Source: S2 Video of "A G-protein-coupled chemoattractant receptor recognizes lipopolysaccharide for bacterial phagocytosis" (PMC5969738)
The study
The authors work with the soil amoeba Dictyostelium discoideum, which hunts and eats bacteria. They ask what part the folic acid receptor fAR1, a G-protein-coupled receptor, and heterotrimeric G-proteins play in how these cells deal with bacteria and with lipopolysaccharide (LPS), a component of the outer membrane of gram-negative bacteria.

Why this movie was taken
Live vegetative (growing-stage) cells were mixed with 1 µm beads coated with LPS (red) and filmed by confocal microscopy. Six panels, in three rows. Top row: wild type (WT). Middle row: far1−, lacking fAR1. Bottom row: gβ− (labelled gbeta-), lacking the G-protein β subunit. Left column: LimEΔcoil-GFP (LimE-G, green), a probe for actin polymerization (F-actin). Right column: PH-CRAC-GFP (PH-G, green), a probe for the membrane lipid PIP3, used to follow PI3K signalling. White arrows are drawn on every panel. No clock or scale bar is visible in the frames supplied, and the frame interval of this movie is not given.

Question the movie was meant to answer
How do cells of each genotype respond to LPS-coated beads, and where do the two probes go in the cell?

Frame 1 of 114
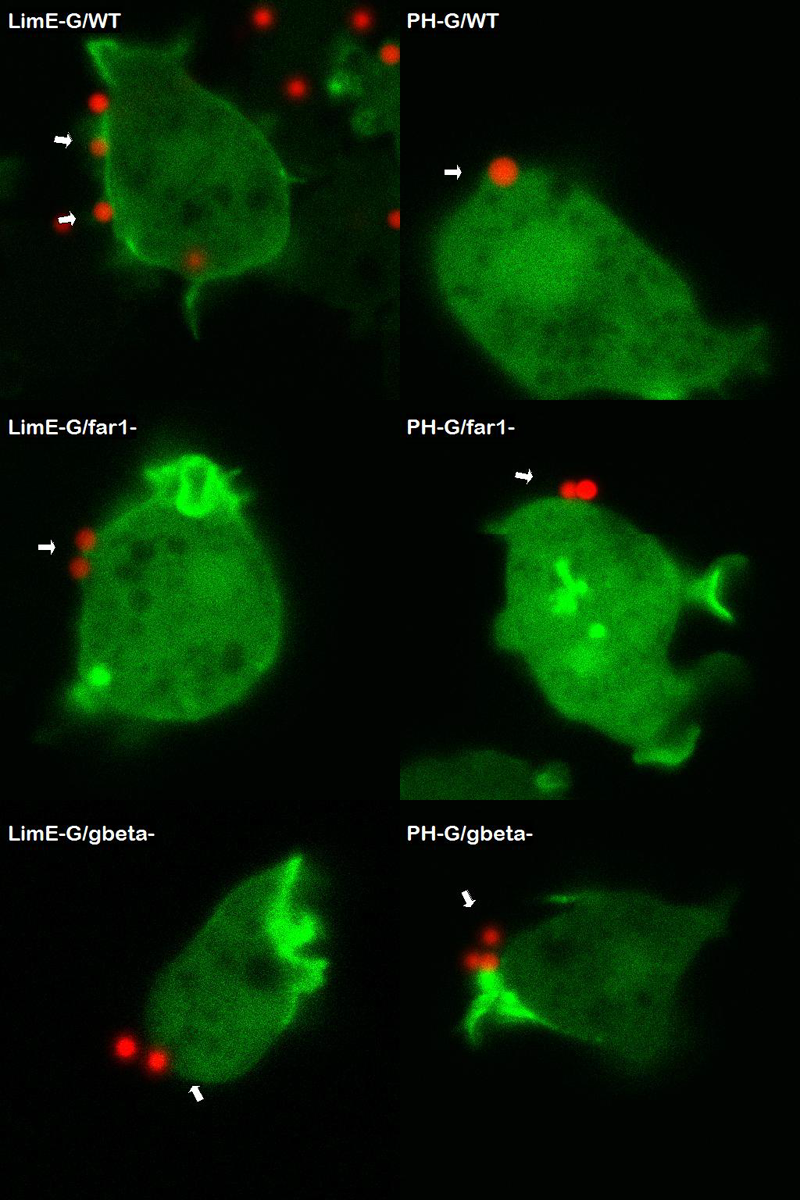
Vegetative Dictyostelium cells eat by wrapping actin-driven membrane around a particle, forming a phagocytic cup that closes into a phagosome. From other work, fAR1 senses folate released by bacteria and signals through Gαβγ to Ras, PI3K and actin. This experiment asks whether LPS on a bead, with no bacterium behind it, is enough to trigger engulfment, and whether that needs fAR1 and Gβ. LimE marks where actin polymerizes, and PH-CRAC leaves the cytosol for membrane where PIP3 is made.

In most panels, beads touch or lie close to cells, but no clear cup surrounds one. The wild-type LimE cell has F-actin along its cortex and in thin projections, with beads against its flank; the wild-type PH cell keeps its probe largely cytosolic, with no PIP3 patch at its bead.

Both mutants already build strong actin and PIP3 structures. The far1− and gβ− LimE cells carry F-actin-rich ruffles away from their beads, and the far1− PH cell has PIP3 in curved protrusions and internal patches, probably macropinocytic cups and vesicles, which in axenic strains form without a particle. So neither gene is needed for these outputs. In the gβ− PH cell, PIP3-rich protrusions adjoin the beads, which could be an early cup or a ruffle that happens to be there.

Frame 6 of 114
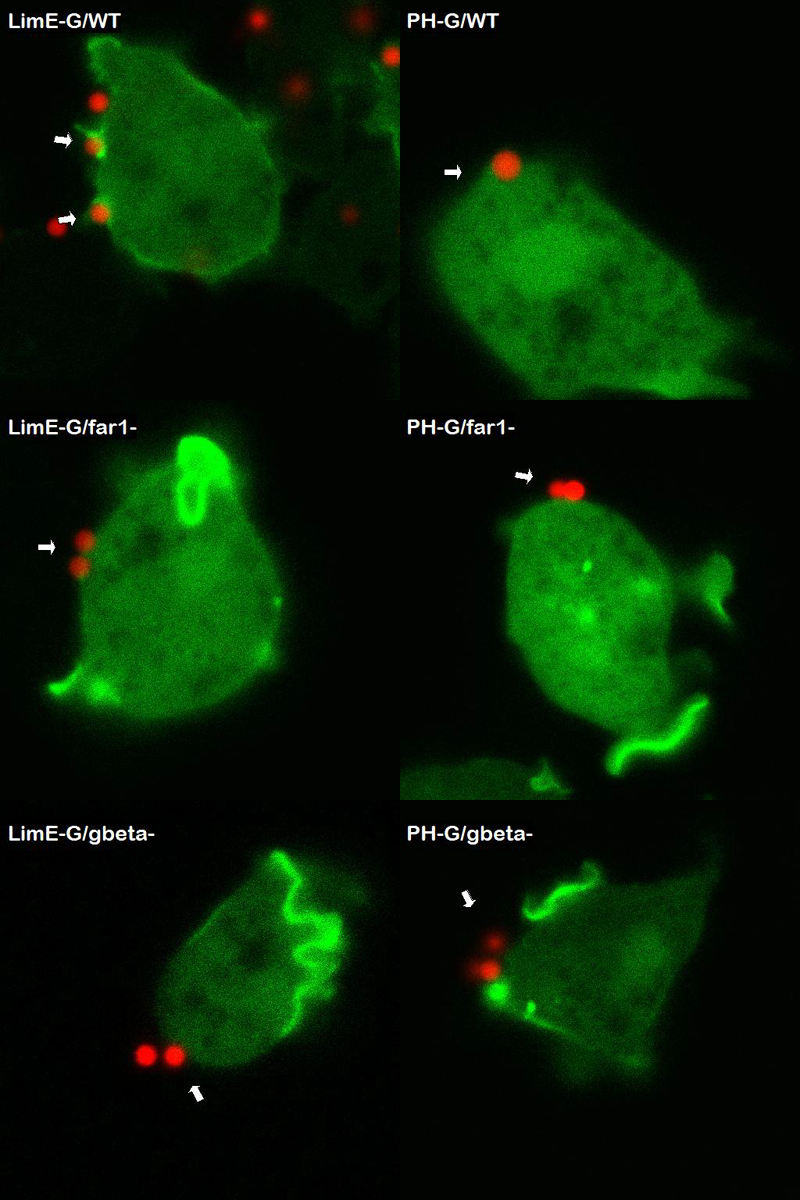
The wild-type LimE cell begins to respond to its beads: F-actin builds up at both arrowed contacts, and thin projections rise beside the upper of these two beads, as expected of a starting phagocytic cup. A neighbouring bead on the same flank gains no comparable actin, so the trigger is local, probably receptors clustering at a particular contact. The wild-type PH cell still shows no PIP3 enrichment at its bead.

The mutants remain active, but mostly elsewhere. In far1−, F-actin condenses into a cap and loop, probably a macropinocytic cup, while its beads recruit none. The far1− PH cell extends a PIP3-rich sheet away from its beads as its internal patches shrink and dim, consistent with PIP3 being broken down on new macropinosomes. The gβ− LimE cell keeps remodelling its ruffle opposite its beads.

In the gβ− PH cell, the protrusion beside the beads shrinks to a spot without enclosing them while another PIP3-rich sheet grows nearby, which favours a ruffle over an early cup.

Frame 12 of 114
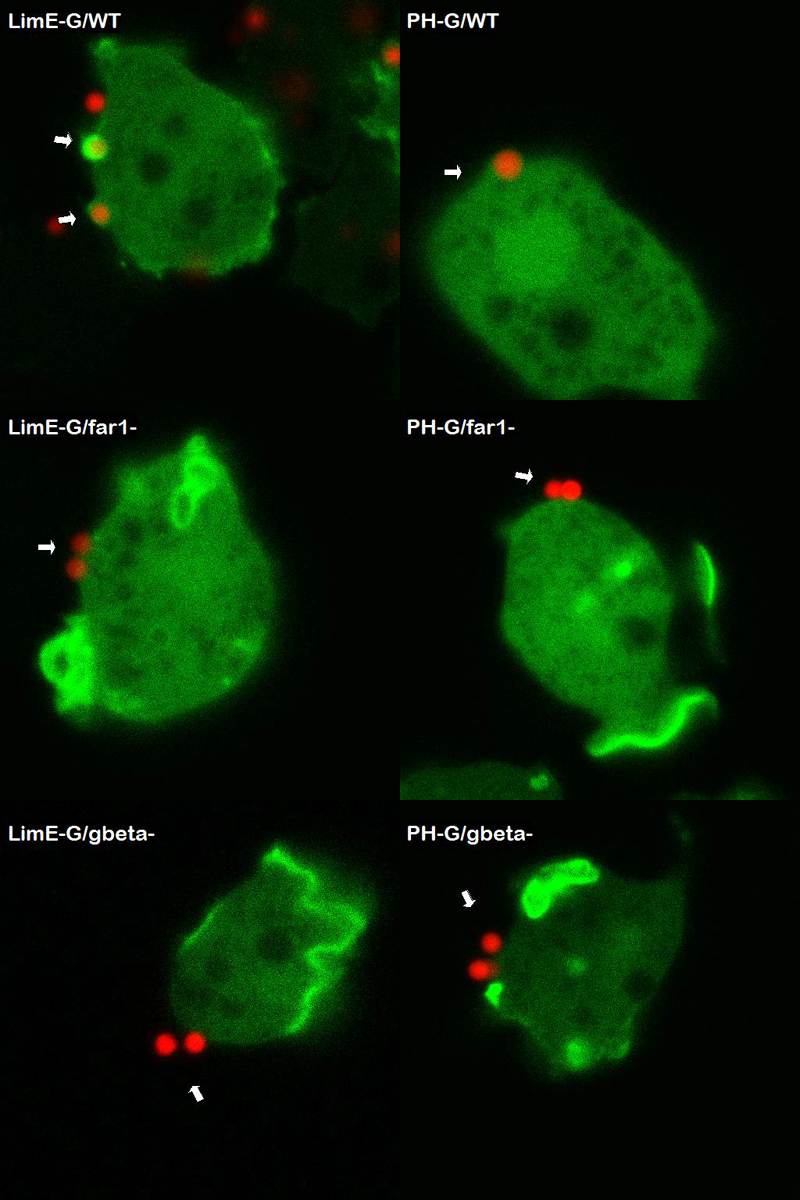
The wild-type LimE cell is now engulfing the upper arrowed bead: F-actin spreads from the contact until it nearly rings the bead, as expected of a phagocytic cup advancing over the particle. The lower arrowed bead loses most of its early contact actin and keeps only a thin, weak rim as the cell edge folds around it, and the unarrowed neighbour remains bare, so each contact proceeds independently. The wild-type PH cell still makes no PIP3 patch, although its cytoplasm begins to bulge up around the bead, as if wrapping has started.

Both mutants can build and curl cups, but not around their beads. In far1−, the old actin cap and loop dim while a new F-actin sheet curls into a ring below the beads, probably a macropinocytic cup. The gβ− PH cell likewise folds its PIP3 sheet into a loop, and an internal PIP3 spot moves inward and fades, consistent with a macropinosome losing PIP3. Its spot beside the beads persists but never surrounds them.

The gβ− LimE cell shifts toward its ruffle and its beads move with it, suggesting they are attached at its rear but have not triggered a cup.

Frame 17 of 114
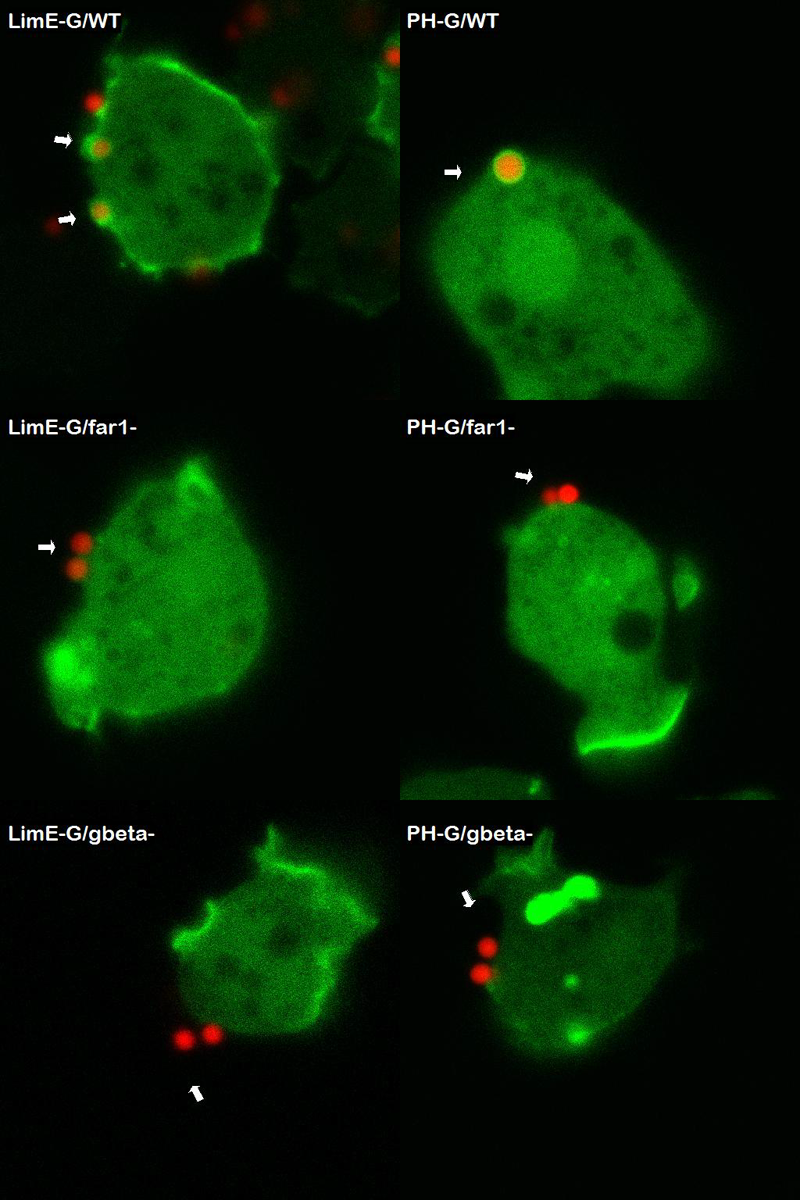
The wild-type PH cell now responds to its bead. Its cytoplasm first closes up around the bead with no PIP3 enrichment, and then PIP3 appears almost at once on all sides, within about one frame, brightening to a complete ring while the bead still sits at the cell edge. PIP3 therefore follows the wrapping in this plane, which suggests that PI3K is activated locally in membrane that already surrounds most of the bead. The delay since contact may reflect a threshold in receptor engagement or in the area of membrane engaged.

In the wild-type LimE cell, F-actin thins on the cell-facing side of the upper arrowed bead while staying on its outer side, as expected if actin disassembles at the cup base as the rim advances. The lower bead's actin rim thickens, and the previously bare neighbour gains a bright actin patch at its contact.

No mutant bead gains a ring. In far1−, the actin loops collapse and internal PIP3 patches fade. The gβ− LimE cell forms a concave actin cup away from its beads; in the gβ− PH cell, the PIP3 loop condenses into a compact body as a new ruffle rises beyond it, probably macropinosome closure, and the spot beside the beads fades.

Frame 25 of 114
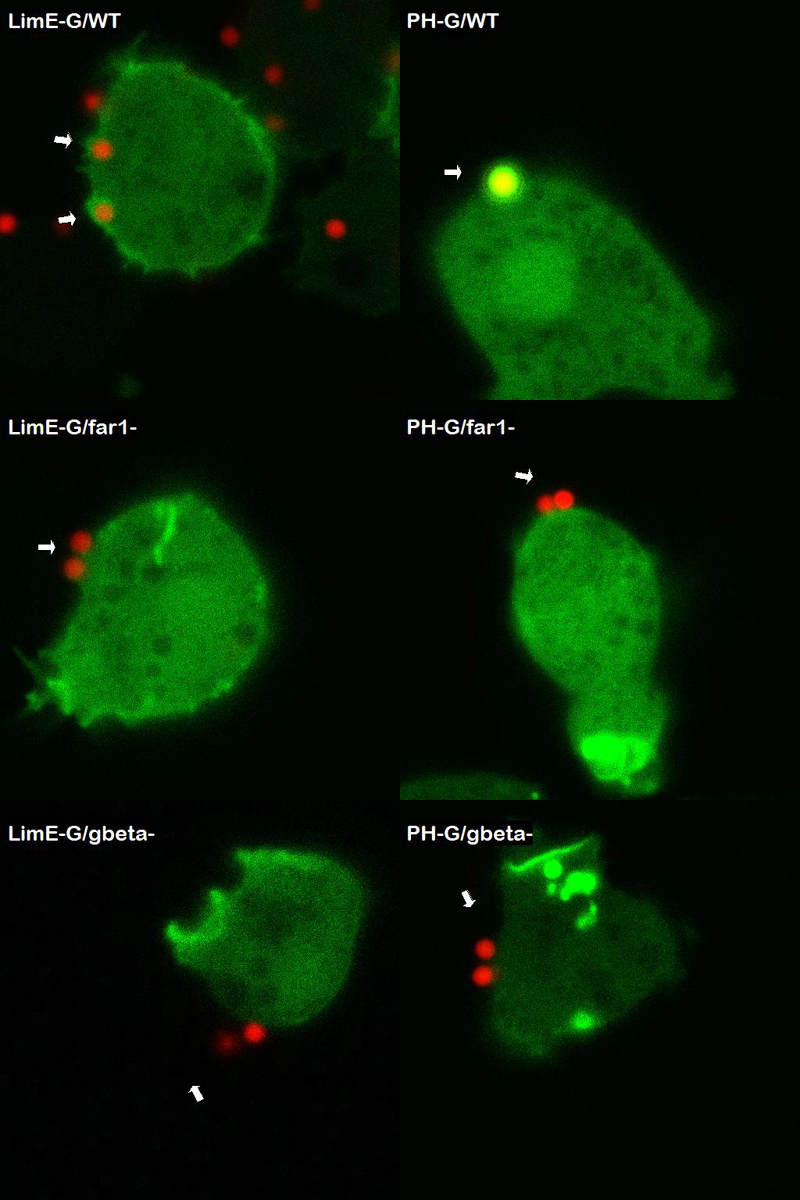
The wild-type LimE cell appears to be finishing engulfment of both arrowed beads, one after the other. F-actin around the lower bead brightens into a ring and then fades, following the upper bead's earlier loss, and both beads end just inside the cell edge. This fits actin disassembly as phagosomes close, though closure itself is not resolved. The neighbouring bead's contact patch fades within a few frames without becoming a cup.

In the wild-type PH cell, PIP3 builds up further until its signal covers the bead, which is still at the cell edge. PIP3 has not yet been cleared, so the phagosome is probably closing or only just closed.

Beads on the mutants still recruit neither probe, and the gβ− LimE cell continues to carry its pair along. Yet the far1− PH cell folds its PIP3 sheet into a dense mass, and the gβ− PH cell's compact body breaks into PIP3-rich vesicles, some moving inward, probably dividing macropinosomes. The missing step therefore seems to be coupling bead contact to this machinery.

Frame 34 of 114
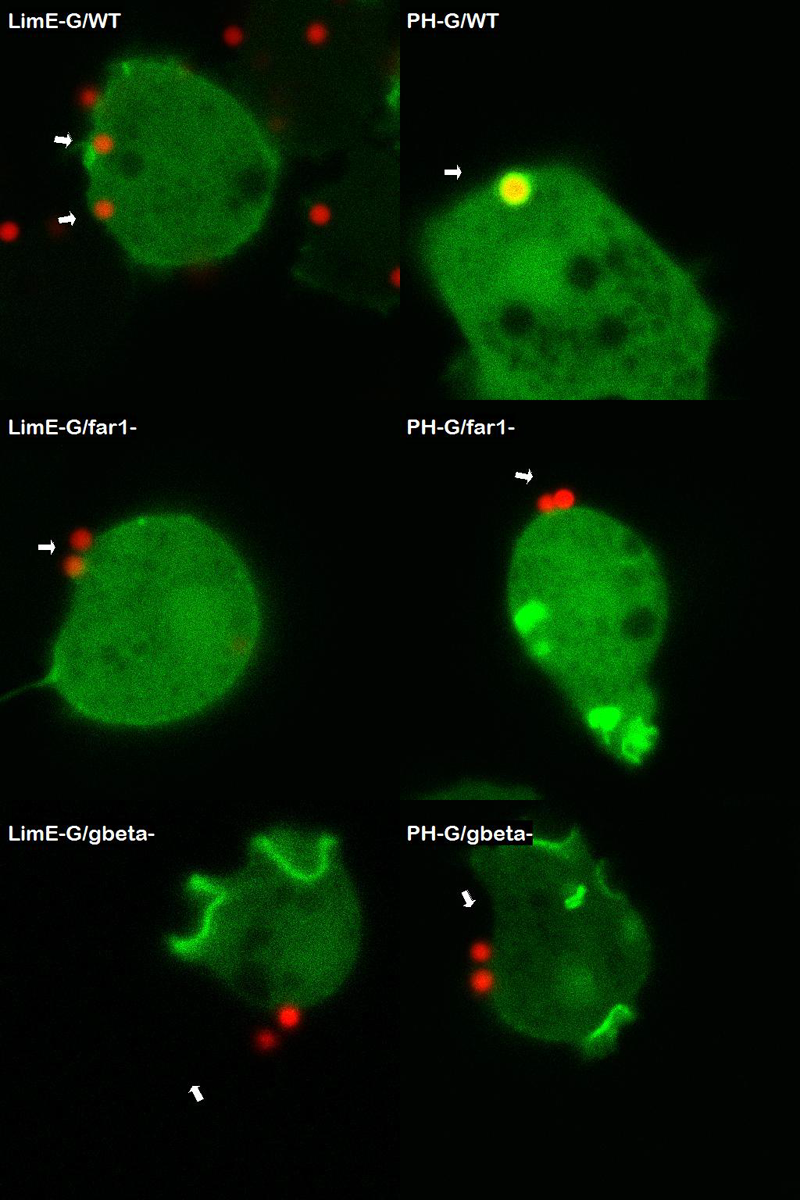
The wild-type PH cell has probably internalized its bead and begun to clear PIP3. The bead moves from the cell edge to just inside it, while the probe over it weakens a little, so that a ring shows again, as expected if phosphatases start to remove PIP3 from a new phagosome. Dark vacuoles also appear deeper in this cell, but none visibly involves the bead. In the wild-type LimE cell, both arrowed beads stay inside without actin coats, consistent with completed uptake. New F-actin at the edge just outside the upper bead looks like separate cortical activity. At the neighbouring bead, a bead-sized F-actin knob rises at the contact and fades within about three frames, leaving the bead outside, probably an abortive cup.

The mutants' arrowed beads remain outside and unmarked while cup-making continues. The gβ− LimE cell quickly sinks a second actin-lined cup, so it now has two, both away from its beads. The gβ− PH cell loses most of its PIP3-rich vesicles as a new ruffle rises opposite its beads. In far1−, the PH cell gains a PIP3-rich patch on its flank and its older mass breaks up, whereas the LimE cell loses its internal actin and most projections, leaving one thin process.

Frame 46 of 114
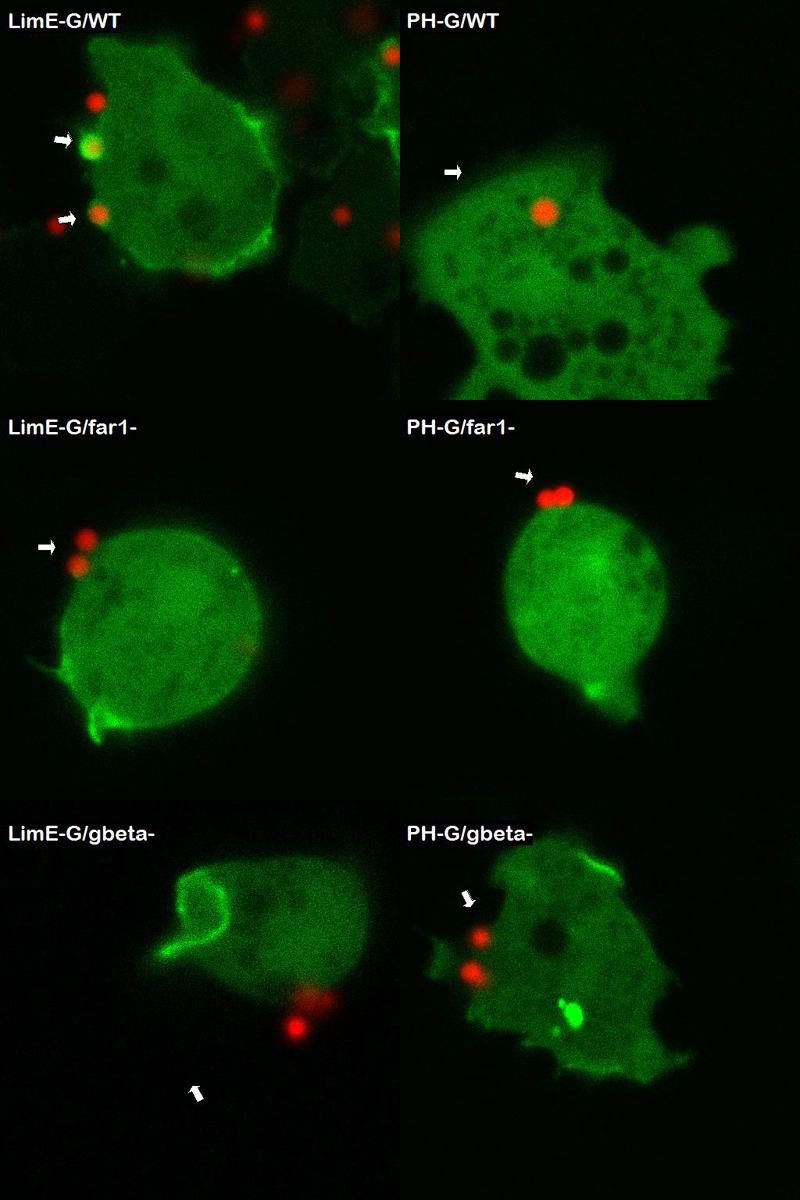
The wild-type PH cell completes its engulfment signal: PIP3 around the bead falls sharply to the level of the cytosol, then the bead moves to about two bead diameters inside the cell with no probe enriched around it, as expected of an internalized phagosome cleared of PIP3.

The wild-type LimE panel restarts. In a single frame the cell returns to its opening shape with both arrowed beads back at its flank, and what follows repeats the first frames exactly: F-actin spreads along the bead-bearing flank and rings the upper bead. This is the first engulfment shown again, so no phagosome has reopened and no bead has been pushed out.

The gβ− LimE cell loses one cup and curls the other into a nearly closed actin ring, probably a macropinosome forming. The gβ− PH cell folds its ruffle and gains bright internal PIP3 bodies. It also extends a lobe past its beads and then partly retracts it, with no PIP3 at them, so membrane proximity alone is not enough. The far1− PH cell abruptly loses its bright patches, possibly partly through focus, while far1− LimE projections regrow away from unmarked beads.

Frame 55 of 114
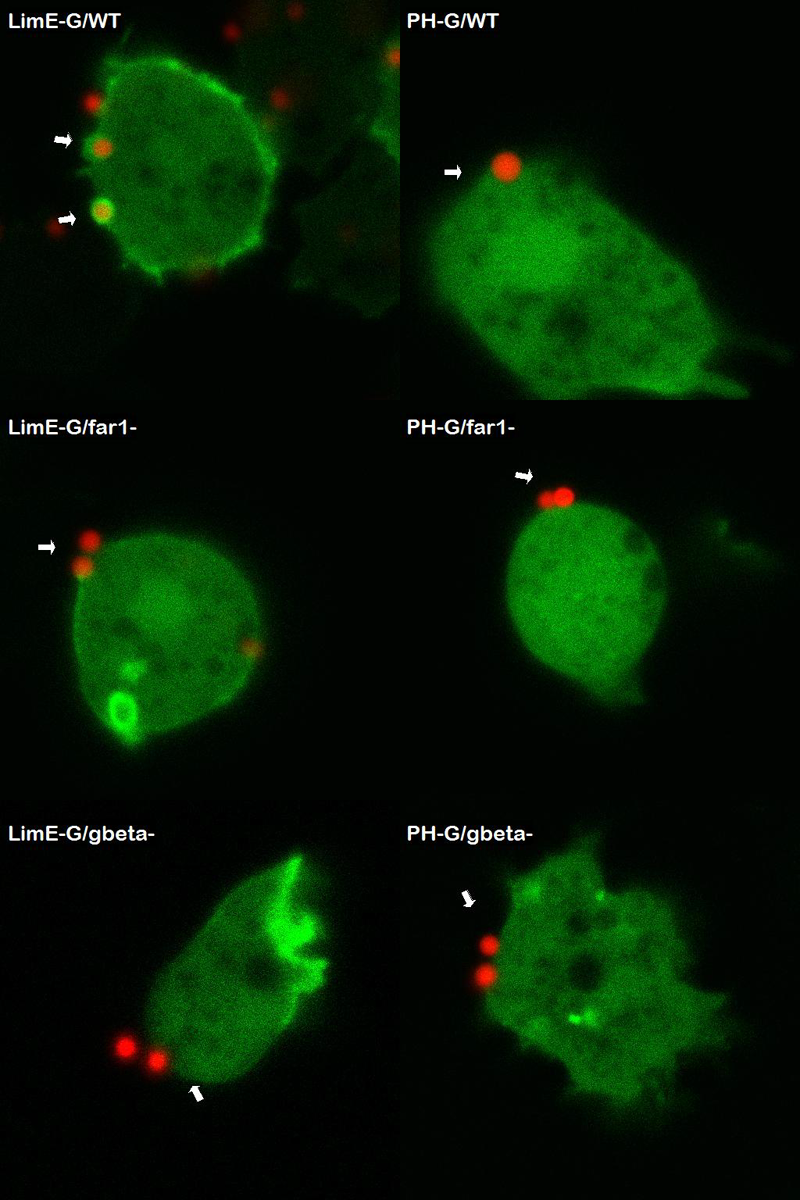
The far1− LimE cell closes a cup: an open actin hook curls into a complete F-actin ring and sinks just inside the edge, probably a macropinosome forming, while its beads gain no ring. A third bead comes into focus at the opposite flank of this cell, likewise with no actin around it. The gβ− PH cell's bright PIP3 body shrinks to small spots, as expected of PIP3 breakdown on internalized vesicles. The gβ− LimE cell's actin ring fades as a new cup opens at the opposite end. Both mutants thus run full cup cycles without engaging their beads.

The wild-type LimE cell draws the upper bead inward, keeping F-actin on its outer side, as actin rings the lower one. This is still the replayed engulfment and adds no second event.

Two more panels restart. The wild-type PH bead's sudden return to an edge without PIP3, with the whole cell changed, brings back the opening frames rather than showing expulsion. So does the gβ− LimE cell's final jump back to its arrow.

